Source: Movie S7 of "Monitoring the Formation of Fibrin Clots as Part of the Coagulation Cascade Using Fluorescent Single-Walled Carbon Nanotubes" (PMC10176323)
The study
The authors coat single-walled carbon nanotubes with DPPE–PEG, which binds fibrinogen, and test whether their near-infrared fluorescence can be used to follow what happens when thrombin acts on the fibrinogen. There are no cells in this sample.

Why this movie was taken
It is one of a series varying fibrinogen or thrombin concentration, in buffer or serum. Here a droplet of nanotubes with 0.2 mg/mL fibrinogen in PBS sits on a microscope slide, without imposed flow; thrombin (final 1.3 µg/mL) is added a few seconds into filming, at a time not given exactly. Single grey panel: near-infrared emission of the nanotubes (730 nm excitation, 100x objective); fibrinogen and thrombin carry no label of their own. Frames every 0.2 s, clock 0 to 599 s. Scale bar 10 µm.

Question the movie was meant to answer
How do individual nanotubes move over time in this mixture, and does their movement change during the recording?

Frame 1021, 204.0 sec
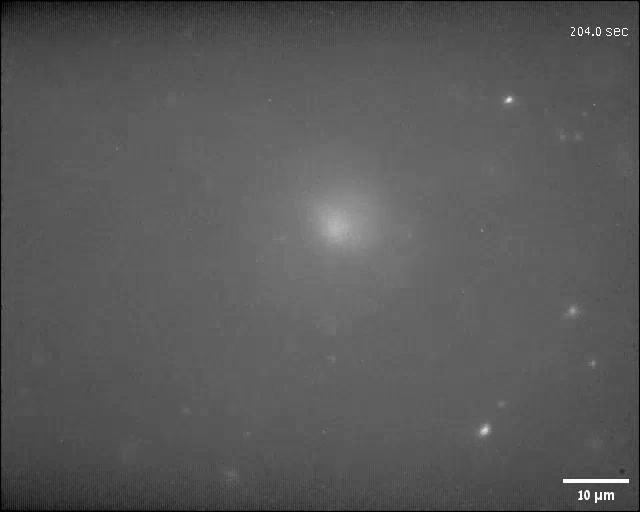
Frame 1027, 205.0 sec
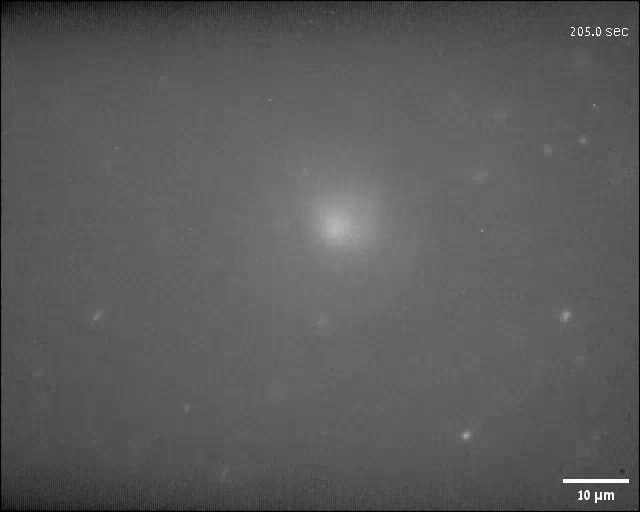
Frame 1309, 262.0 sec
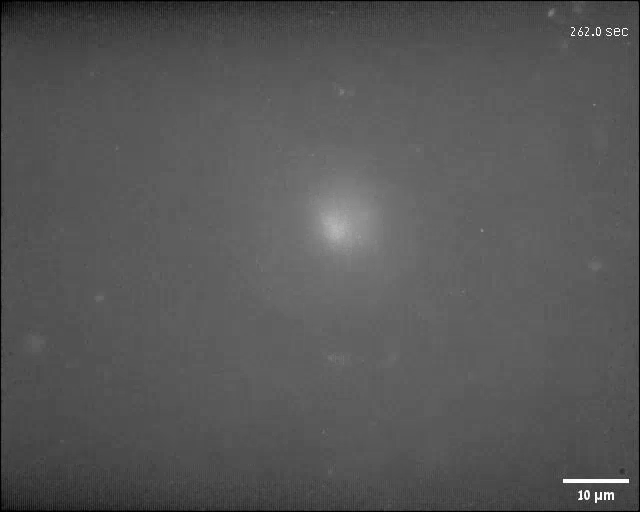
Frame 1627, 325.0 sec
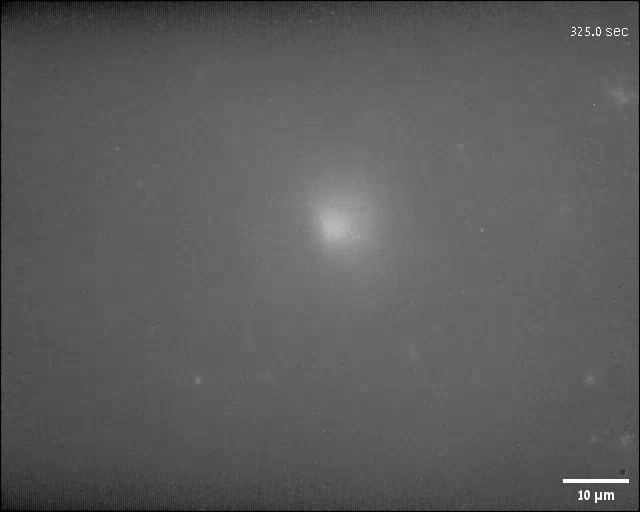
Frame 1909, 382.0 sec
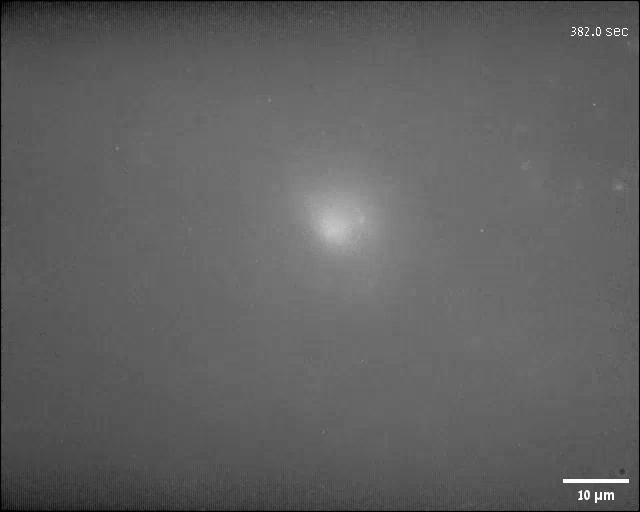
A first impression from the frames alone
A 6 to 8 µm cluster of nanotubes keeps its members while its tail swings and folds back. Seen (tracked in the notes; visible near 274 s in the sheets): a knot of spots with a tail of three or four more stays together for over 20 s while changing shape. Established: unlinked nanotubes at this mobility would scatter within seconds. Inference: the members are joined by something soft and longer than a direct tube-to-tube contact. Short fibrin strands bridging nanotube-bound fibrinogen are one candidate, which would make this a linked stage before any gel. A floppy fibrin-free aggregate would look the same.

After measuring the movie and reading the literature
Floppy nanotube groups drift together after thrombin
In one of six movies examined, from about four minutes after thrombin was added, some glowing nanotube spots drifted together as loose groups or pairs a few micrometres across for about 8 to 20 seconds, as if softly tied together; whether fibrin ties them was not tested.

The tests that would name the cause could not be run: none of the movies opened is a long thrombin-free drop, a second drop at this dose, or has labelled or blocked fibrin. What follows is firm for movement and tentative for mechanism.

After thrombin converts fibrinogen to fibrin, small branched aggregates are expected before a gel. The first reader saw a knot of nanotubes in Movie S7 that might be one. The object is real. From 265 to 285 s a group of sharp spots with a short tail crosses the upper right. Its radius of gyration stays at 1.5-2.9 µm until defocus begins, while the tail shortens and turns. At the diffusion measured for spots then, unlinked spots would stay this compact in about 1-2% of simulations; at four-fold slower diffusion the figure is 25%. The drift toward the glow is shared by other objects. Individual members cannot be followed at 1 s sampling.

It is not alone in S7: a second string and at least three pairs also travel together. Close pairs are no commoner than chance before 3 min (only 5 pairs before thrombin), then four times chance from 4 min on, with distant pairs at chance; close spots move relative to each other about two times less than distant ones.

The other five movies did not repeat it. With ten-fold less thrombin (S6), or ten-fold less fibrinogen and more thrombin (S3), no moving pair lasts 8 s, though small excesses of 1.4-1.6 appear at the loosest threshold. S5 is arrested within seconds. S4, with the same fibrinogen and more thrombin, should show clustering sooner or arrest; it shows no clear excess, with few spots left. A dose window is therefore not established, and a single-drop accident or drifting debris remains possible.

Fibrin links are still the likeliest cause, about 55%: the groups appear after thrombin, follow a general slowing, and the same nanotubes with fibrinogen alone do not bundle by published cryo-TEM. Fibrin-free aggregates are the main rival.

The paper reports large clusters under flow, says large ones are not seen in the droplet, and treats spots as individual nanotubes. Small moving groups are not described in what I read, nor plotted in Fig S5b. If they are microclots, some tracked slowing in this drop would be cluster drag, a modest caution for the assay.

Next: replicate drops, a 10 min thrombin-free drop, 5 Hz tracking, labelled fibrinogen, GPRP and plasmin.

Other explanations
1. Fibrin-free or ageing floppy nanotube aggregates. For: links unlabelled; no 10 min thrombin-free drop; S4 does not show the dose trend. Against: S3 and S6 have no persistent mobile pairs in the same 10 min; cryo-TEM without thrombin shows no bundling. About 25%.
2. Preformed debris, or clot fragments formed elsewhere in the drop, carried in by drift. For: clusters enter from the edge with the bulk drift; a single-drop accident would explain 1 of 6 movies. Against: at least 5 separate groups or pairs over 5 min, and general slowing. About 15%; if the fragments are fibrin this overlaps the main reading.
3. Chance neighbours in a common flow. Against: 0.8-2% for the cluster at the measured D (25% if D were 0.1), pair ratio 4, slower relative motion. About 2%.
4. One defocused particle broken into speckle by blur and compression. For: rings and textured blobs exist and may add close pairs. Against: separate sharp spots over 6-10 µm that reorient. About 3%.
5. Rigid tumbling instead of a soft body (compatible with 1 and the main reading). Separation sd 0.3-0.9 µm includes misassigned spots and tilt; flexible is favoured, not proved.

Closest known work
PMC10176323 (opened, nearest): same system; flow-grown clusters of about 20 µm and slowing in droplets. Left as new: mobile, shape-changing groups and pairs of a few micrometres in one quiescent drop, with close pairs at four times chance.
PMC4729864 (opened): same coating with fibrinogen, no thrombin; no bundling.
PMC8260279 (opened): soluble fibrin holds multimeric clusters with a protofibril core, by AFM on surfaces; not moving in solution.
PMC11492180 (opened): 2024 review; repeats the slowing only.
PMC8668889 (abstract only): protein particles cluster before a percolating gel; different protein.
PMC5228039 (abstract only): polyphosphate gives fibrin knots and short protofibrils; mobile clusters not stated.
Established knowledge: fibrin polymerisation passes through oligomers, protofibrils and branched microaggregates before the gel point, so such a stage is expected.

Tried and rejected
Detector for >=4 spots linked within 16 px: too strict, it broke the visible cluster into 1-3 s pieces, so zero counts elsewhere were not used as evidence. Immobile-spot count in time medians: failed, 86-126 in every movie (fixed pixels and compression). Pair return probability (0.50 in S7 at 5 s for 240-420 s, 0.21 for 420-595 s; S3 and S6 0.00-0.05): partly explained by slower diffusion, as unlinked pairs at D 0.31 return 0.09 with a ±1 µm focus and 0.53 without focus limits; so it does not prove linkage. Directed motion to the glow: rejected. Cluster step D (0.36-0.67): not used, inflated by centroid jumps and not lower than single spots. Duplicate frames: none. Not run: raw 5 Hz tracking (only every 5th frame decoded), S12 (movie limit reached).

